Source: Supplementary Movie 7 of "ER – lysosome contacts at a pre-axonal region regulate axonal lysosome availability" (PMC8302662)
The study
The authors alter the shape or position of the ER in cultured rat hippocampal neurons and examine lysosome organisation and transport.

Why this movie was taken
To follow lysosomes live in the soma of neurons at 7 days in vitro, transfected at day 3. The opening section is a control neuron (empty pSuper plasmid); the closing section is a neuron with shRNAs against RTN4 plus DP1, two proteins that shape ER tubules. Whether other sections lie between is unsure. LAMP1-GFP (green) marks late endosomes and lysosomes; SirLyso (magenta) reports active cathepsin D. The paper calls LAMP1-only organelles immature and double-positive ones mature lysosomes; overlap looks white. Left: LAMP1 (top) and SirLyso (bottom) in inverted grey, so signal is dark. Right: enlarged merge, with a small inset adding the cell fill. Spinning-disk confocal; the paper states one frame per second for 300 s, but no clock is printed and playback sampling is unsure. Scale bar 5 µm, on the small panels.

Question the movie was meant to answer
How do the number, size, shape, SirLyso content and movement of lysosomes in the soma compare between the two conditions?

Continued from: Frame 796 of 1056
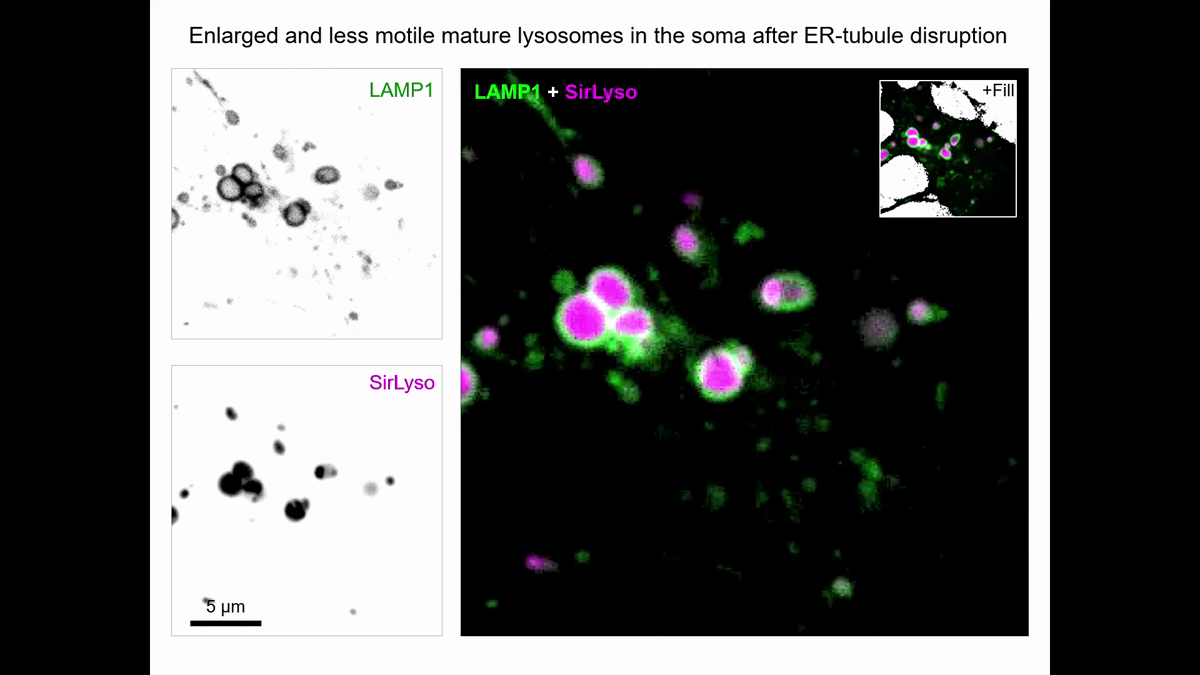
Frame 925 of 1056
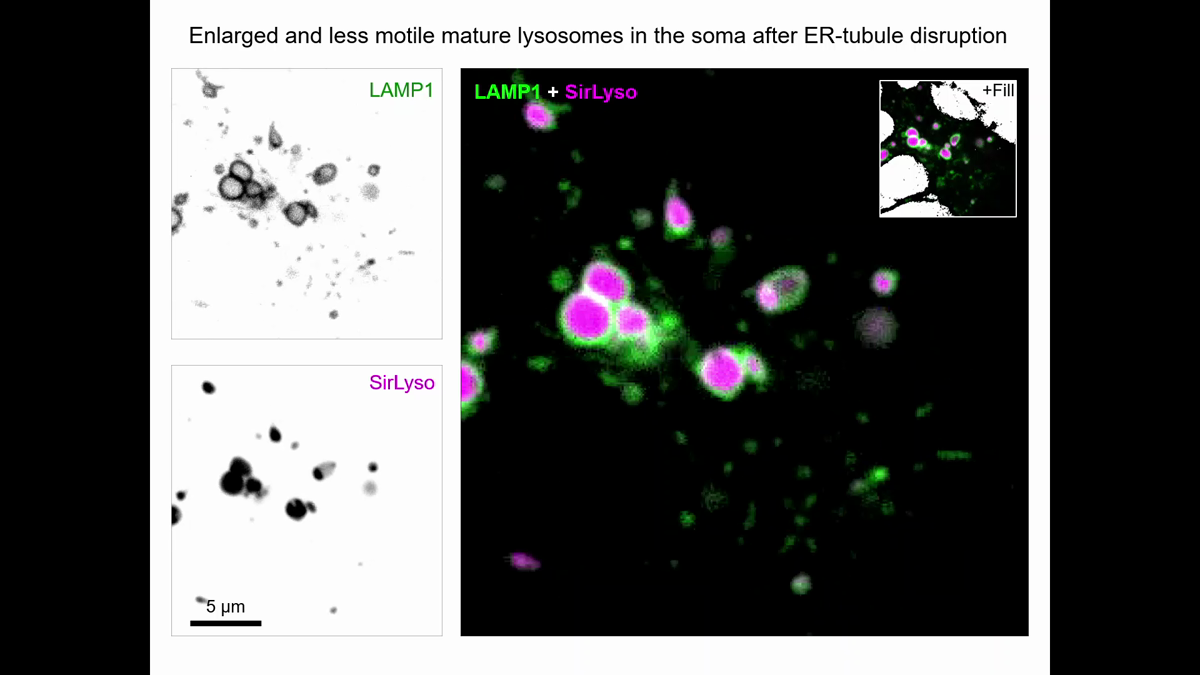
Large mature lysosomes stay put while smaller ones travel and send out membrane. The swollen trio hardly shifts and its three lumens stay separate, while the lysosome above it moves about 2.5 µm further toward the field's edge, and one beyond the elongated lysosome moves about 1.5 µm. The LAMP1-only strand first meets the lysosome above the trio, then lies beside it and fades, so the two were not lastingly joined.

The mature lysosome nearer the trio dims briefly, recovers, then twice grows a thin LAMP1 tubule of about 1.5 µm or more, and shortens each to a blunt or pointed tip. Motors probably pull out such membrane, so disrupting ER tubules has not abolished tubulation. The elongated lysosome also extends a LAMP1-only strand, about 2 µm long, reaching a LAMP1 punctum beside the large lysosome right of the trio. A bead on the strand moves away, the strand thins, and the connection is lost. That could be a tubule breaking, so fission cannot be ruled out here, although small organelles passing in file would look alike.

The small mature neighbour docked on the large lysosome loosens slightly and shows its own lumen more clearly; it was a separate body before, so late fission is unnecessary. The elongated lysosome turns, its SirLyso-rich end still distinct from the dimmer lumen.

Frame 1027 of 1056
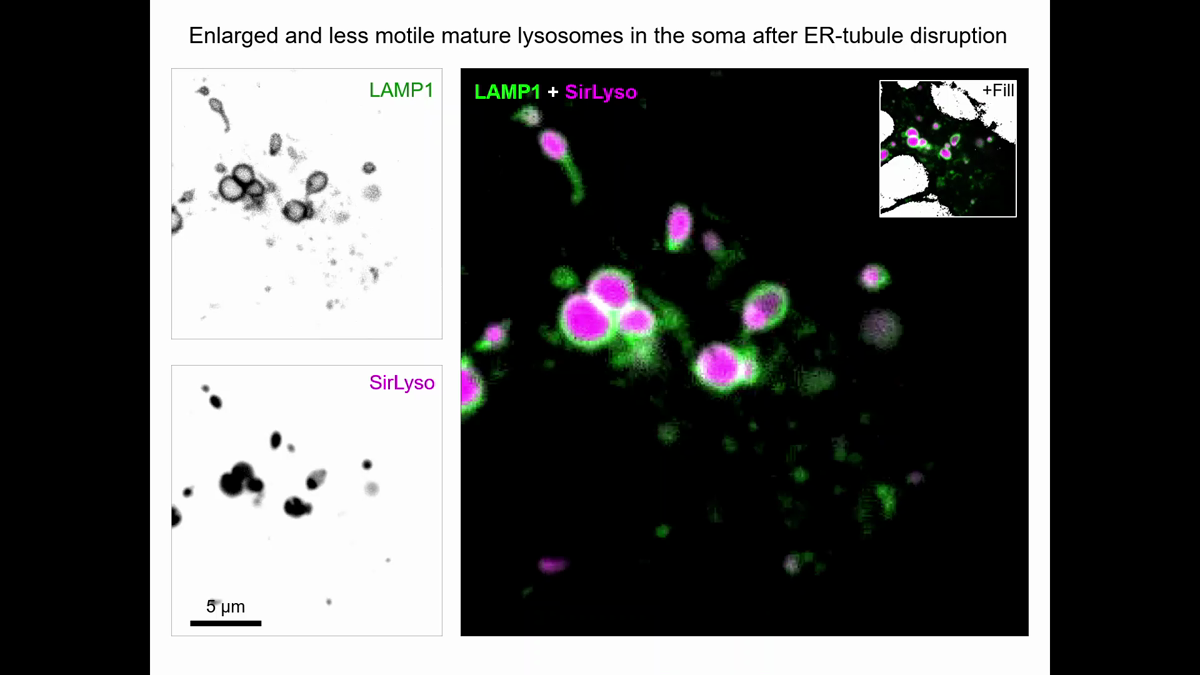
A mature lysosome near the field's edge is remodelling its membrane and moving, so disrupting ER tubules has not abolished either process. A thin LAMP1-only thread grows from it to about 3 µm, shortens to a blunt piece, stretches again to more than 2 µm, and ends near 1.5 µm, while the lysosome reverses and travels about 1 µm along the thread's direction. A motor pulling the tubule could draw the body after it. Repeated growth and retraction from the same pole make an attached tubule more likely than a file of small organelles, which remains possible.

A small LAMP1-rich body with a SirLyso-positive end runs in from deeper in the soma, roughly parallel to the thread, covers about 3 µm, presses against this lysosome, slides past it and ends up separated behind it. It was already separate when it came, so this is a brief contact with a passing neighbour, not fission, and no lasting fusion follows.

The swollen trio still holds its place with three separate lumens. Right of it, the small neighbour presses back against the large lysosome, as a docked body would. Compared with the control soma, mature lysosomes here remain fewer and larger, yet SirLyso-rich. The largest barely move, but isolated control lysosomes also mostly stay local, and one neuron of each kind cannot establish how general any difference is.

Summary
Neuronal lysosomes mature by gaining active hydrolases, while fusion, fission and transport by motors set their size and position. ER contacts promote endosomal tubule fission in other cells [PMC5412567]. In the control soma (live about frames 49–499, held before and after), abundant small, mostly separate organelles in both maturation states jostled locally. Chains and clusters formed and dispersed (frames 181–439), and some contacts persisted without clear fusion (frame 514), with no net change in number or obvious build-up of large bodies.

In the neuron with disrupted ER tubules (live about frames 579–1027), mature lysosomes were fewer and some swollen to nearly 2 µm, with a LAMP1 rim around a SirLyso-rich lumen. LAMP1-only organelles were sparser and fainter. A trio pivoted slightly but stayed docked and unfused, while smaller mature lysosomes ran 2–4 µm (frames 667–1027). Several extended LAMP1 tubules (frames 796–1027). Impaired fission with continuing fusion is a plausible cause, but no fusion and at most one possible tubule break was seen. If each live section is the stated 300 s, which its update rhythm supports, one movie frame is about 0.67 s.

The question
Partly answered. Number, size and shape differ clearly between these two cells: about 220–235 LAMP1 and 150 SirLyso spots in the control field, against about 65 and 25, some round or elongated and swollen, after ER-tubule disruption. Both counts stay steady, and crowding makes them approximate. The swollen lysosomes are SirLyso-rich, so cathepsin D is active, although a dim lumen and a faint large body show that content varies; display scaling may differ between sections. Movement is less clear-cut than size. Over about 30 s the swollen trio and its large neighbour typically shift about 0.1 µm, but so do isolated control lysosomes, whereas smaller lysosomes in the disrupted cell typically shift 0.25–0.35 µm and sometimes run. Crowded control organelles could not be tracked, so this does not measure overall motility. Another movie of the study, in which ER tubules are moved from soma to axon, also shows enlarged, ring-like LAMP1 bodies, which supports the size effect. One neuron per condition here, in one plane, cannot establish generality.

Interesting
1. The elongated lysosome keeps a SirLyso-bright end beside a dimmer lumen (frames 667–1027). It could be a docked neighbour or a subcompartment holding the enzyme. The difference is clear, its structure uncertain. Correlative electron microscopy, or bleaching one end and watching for recovery, would distinguish them.

2. Mature lysosomes still extend LAMP1 tubules lacking visible SirLyso, up to about 3 µm and repeatedly from the same body (frames 817–901, 969–1027). One strand from the elongated lysosome beads and loses its connection (frames 861–895), possibly scission. Membrane may be pulled out while lumenal content is retained, with scission slowed rather than tubulation. I am fairly sure of the extension, unsure about scission. Imaging tubules with an ER marker, and counting scissions in control, knockdown and rescued neurons, would test this.

3. Some SirLyso-positive, LAMP1-poor bodies may not belong to the imaged neuron. One at the control's left margin (frames 181 and 514) lies outside the cell fill, probably in an untransfected neighbour, and would inflate mature-lysosome counts. By contrast, the one below the disrupted soma (frames 667 and 1027) lies on a thin filled process, so it may be this neuron's own. I am moderately sure, since the fill outline is small and does not visibly update. Endogenous LAMP1 staining with a membrane marker would test it.

